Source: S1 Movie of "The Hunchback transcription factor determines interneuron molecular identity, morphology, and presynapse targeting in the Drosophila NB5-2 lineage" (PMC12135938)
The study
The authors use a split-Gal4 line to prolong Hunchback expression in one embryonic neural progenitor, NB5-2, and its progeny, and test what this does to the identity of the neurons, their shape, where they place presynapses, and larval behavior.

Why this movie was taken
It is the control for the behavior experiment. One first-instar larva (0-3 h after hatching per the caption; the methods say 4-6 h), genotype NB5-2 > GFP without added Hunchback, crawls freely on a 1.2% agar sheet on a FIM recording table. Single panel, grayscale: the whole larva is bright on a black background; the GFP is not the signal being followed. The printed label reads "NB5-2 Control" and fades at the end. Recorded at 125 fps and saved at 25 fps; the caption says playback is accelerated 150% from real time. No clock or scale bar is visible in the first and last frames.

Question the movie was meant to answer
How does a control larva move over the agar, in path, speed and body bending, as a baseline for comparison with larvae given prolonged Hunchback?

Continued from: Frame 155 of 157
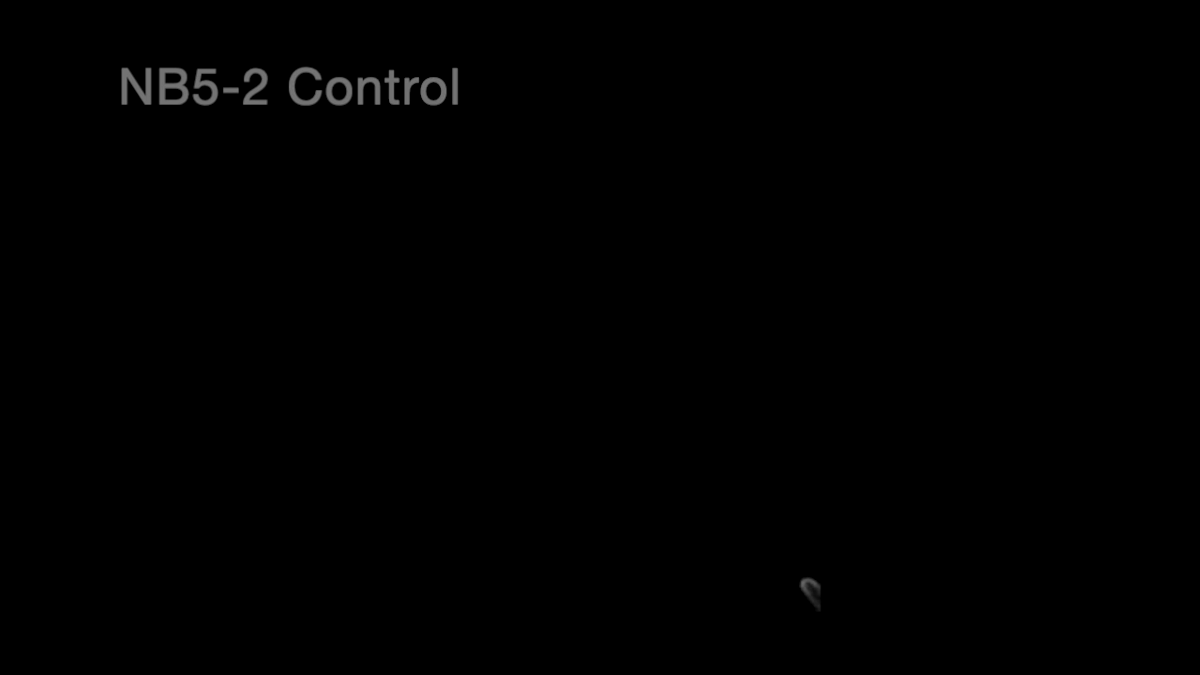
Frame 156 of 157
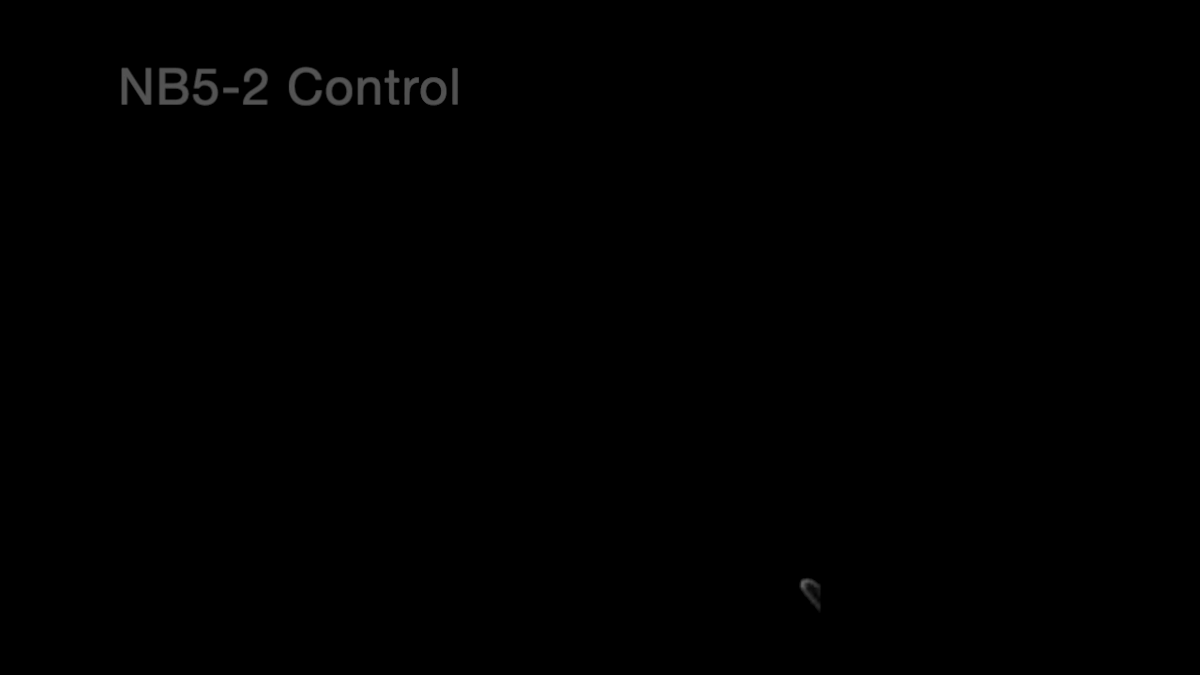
The larva's rear hardly moves over this single frame step. The tail tip stays in almost the same place, with the same outline and heading, so no new pull-up or bend is visible. The rear dims only a little, staying within its recent range, so this gives no clear sign of a looser grip on the agar.

The tail has now gone through advance, hold, advance and hold in successive frames. The same alternation appeared repeatedly while the whole larva was in view. There, head and tail often advanced in turn rather than together, with matching changes in body length, which frame timing alone would not produce. A planted tail between strides is therefore the likelier reading of this hold, although irregular timing could add to the contrast. One still step is too short to show that the larva has stopped, and with the front out of view, continued extension ahead cannot be checked.

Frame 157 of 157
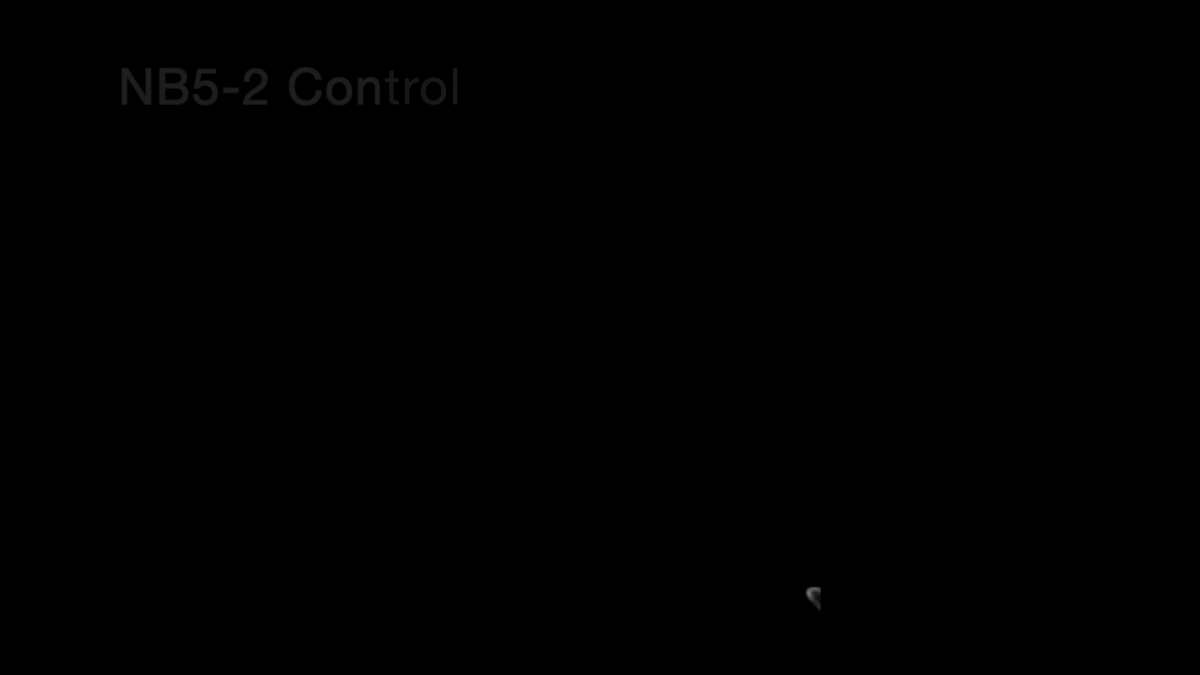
The larva draws its tail forward once more, so the still step just before was not a stop. The tail tip advances by about a sixth of a body length along nearly the same heading, and only a small piece of the rear remains in view. Rear segments are therefore probably still contracting and releasing the agar in turn, although no wave can be seen.

The tail has now alternated between advance and hold on five successive steps. Similar runs of alternation came and went earlier, whenever the larva's strides lasted only two or three frames. Sampling so few frames per stride would give this pattern, so repeated strides remain the likelier cause; uneven frame timing cannot be fully excluded.

The tail stays about as bright while the label fades strongly, so the larva's own signal is not fading and contact at the rear appears to hold.

The larva leaves the field still moving forward, consistent with the sustained crawling seen throughout this control. Its final head movements and body bending are not recorded.

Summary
A Drosophila larva crawls by contraction waves that, in other studies, run from tail to head through the body-wall muscles, timed by circuits in the ventral nerve cord. Steering adds stronger contraction on one side of the front segments. No clock is visible, so times are frame numbers.

This larva crawls forward from frame 2 until its head leaves the field by frame 150. It covers roughly ten body lengths, near one per 15 frames on average. Movement comes in strides: head and tail advance in quick steps every two to three frames, and length changes by about 5 to 8 percent as the head leads and the tail catches up. The wave inside a single stride cannot be followed.

It steers with head-led bends, clearest by frames 15, 50, 100 and 112, and with gentler turning between. The sharpest turn, about 25 degrees, comes between frames 87 and 105; a smaller one to the opposite side follows by frame 125. In these four bends the pace falls to roughly half and then recovers. No reversal or long stop appears. After frame 150 only the rear remains visible, still advancing at frame 157.

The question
The movie answers this partly. The control larva follows a gently curving path at a fairly steady pace, slowing briefly in its stronger bends and straightening again. Frames 10 to 148 show this best, with bending clearest near frames 12, 26, 50, 100 and 112. After frame 150, the cut-off body prevents measurement of length or bending.

The stride rhythm is measurable in frames: about 2.6 to 2.8 frames per stride, and a little under a fifth of a body length each. Head-tail offsets share this rhythm and its period drifts, so uneven frame timing is unlikely to explain all of it. Absolute speed and stride rate per second are not established, because there is no scale or clock. Recording at 125 fps, saving at 25 fps and 150% acceleration do not fit together unless frames were dropped. Taken at face value, 150% would mean about six strides per second. Larvae in other work make about one (PMC5117870), so the true acceleration is probably much greater. One animal illustrates a baseline; it cannot define one, nor show any effect of Hunchback.

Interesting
1. The larva's heading changes by roughly 95 degrees to the same side between frames 2 and 150, despite corrections to the other side. This could reflect a persistent left-right motor bias, the arena or chance. The net curve is clear; its cause is unknown. Repeated runs of many larvae, with the agar rotated between trials, would test this.

2. Steering and propulsion seem to interact. Pace roughly halves around frames 10 to 14, 46 to 50, 95 to 104 and 108 to 114, when the front bends most or switches sides, but not in the gentle turn by frame 73. In other work, large, fast head sweeps go with inhibited peristalsis (PMC5117870). I am fairly confident of the slowing, but not of the circuit. Imaging segmental muscle calcium during turns, then silencing candidate interneurons, would test it.

3. Contact at the head dims by about a fifth at the sharp turn near frame 98, stays dim until about frame 111, and brightens as the head bends the other way. Because it outlasts the swing, a brief release of grip is not enough to explain it. Confidence is low, because rolling or uneven illumination could also change brightness. Higher-magnification contact imaging with mouth-hook tracking would help.

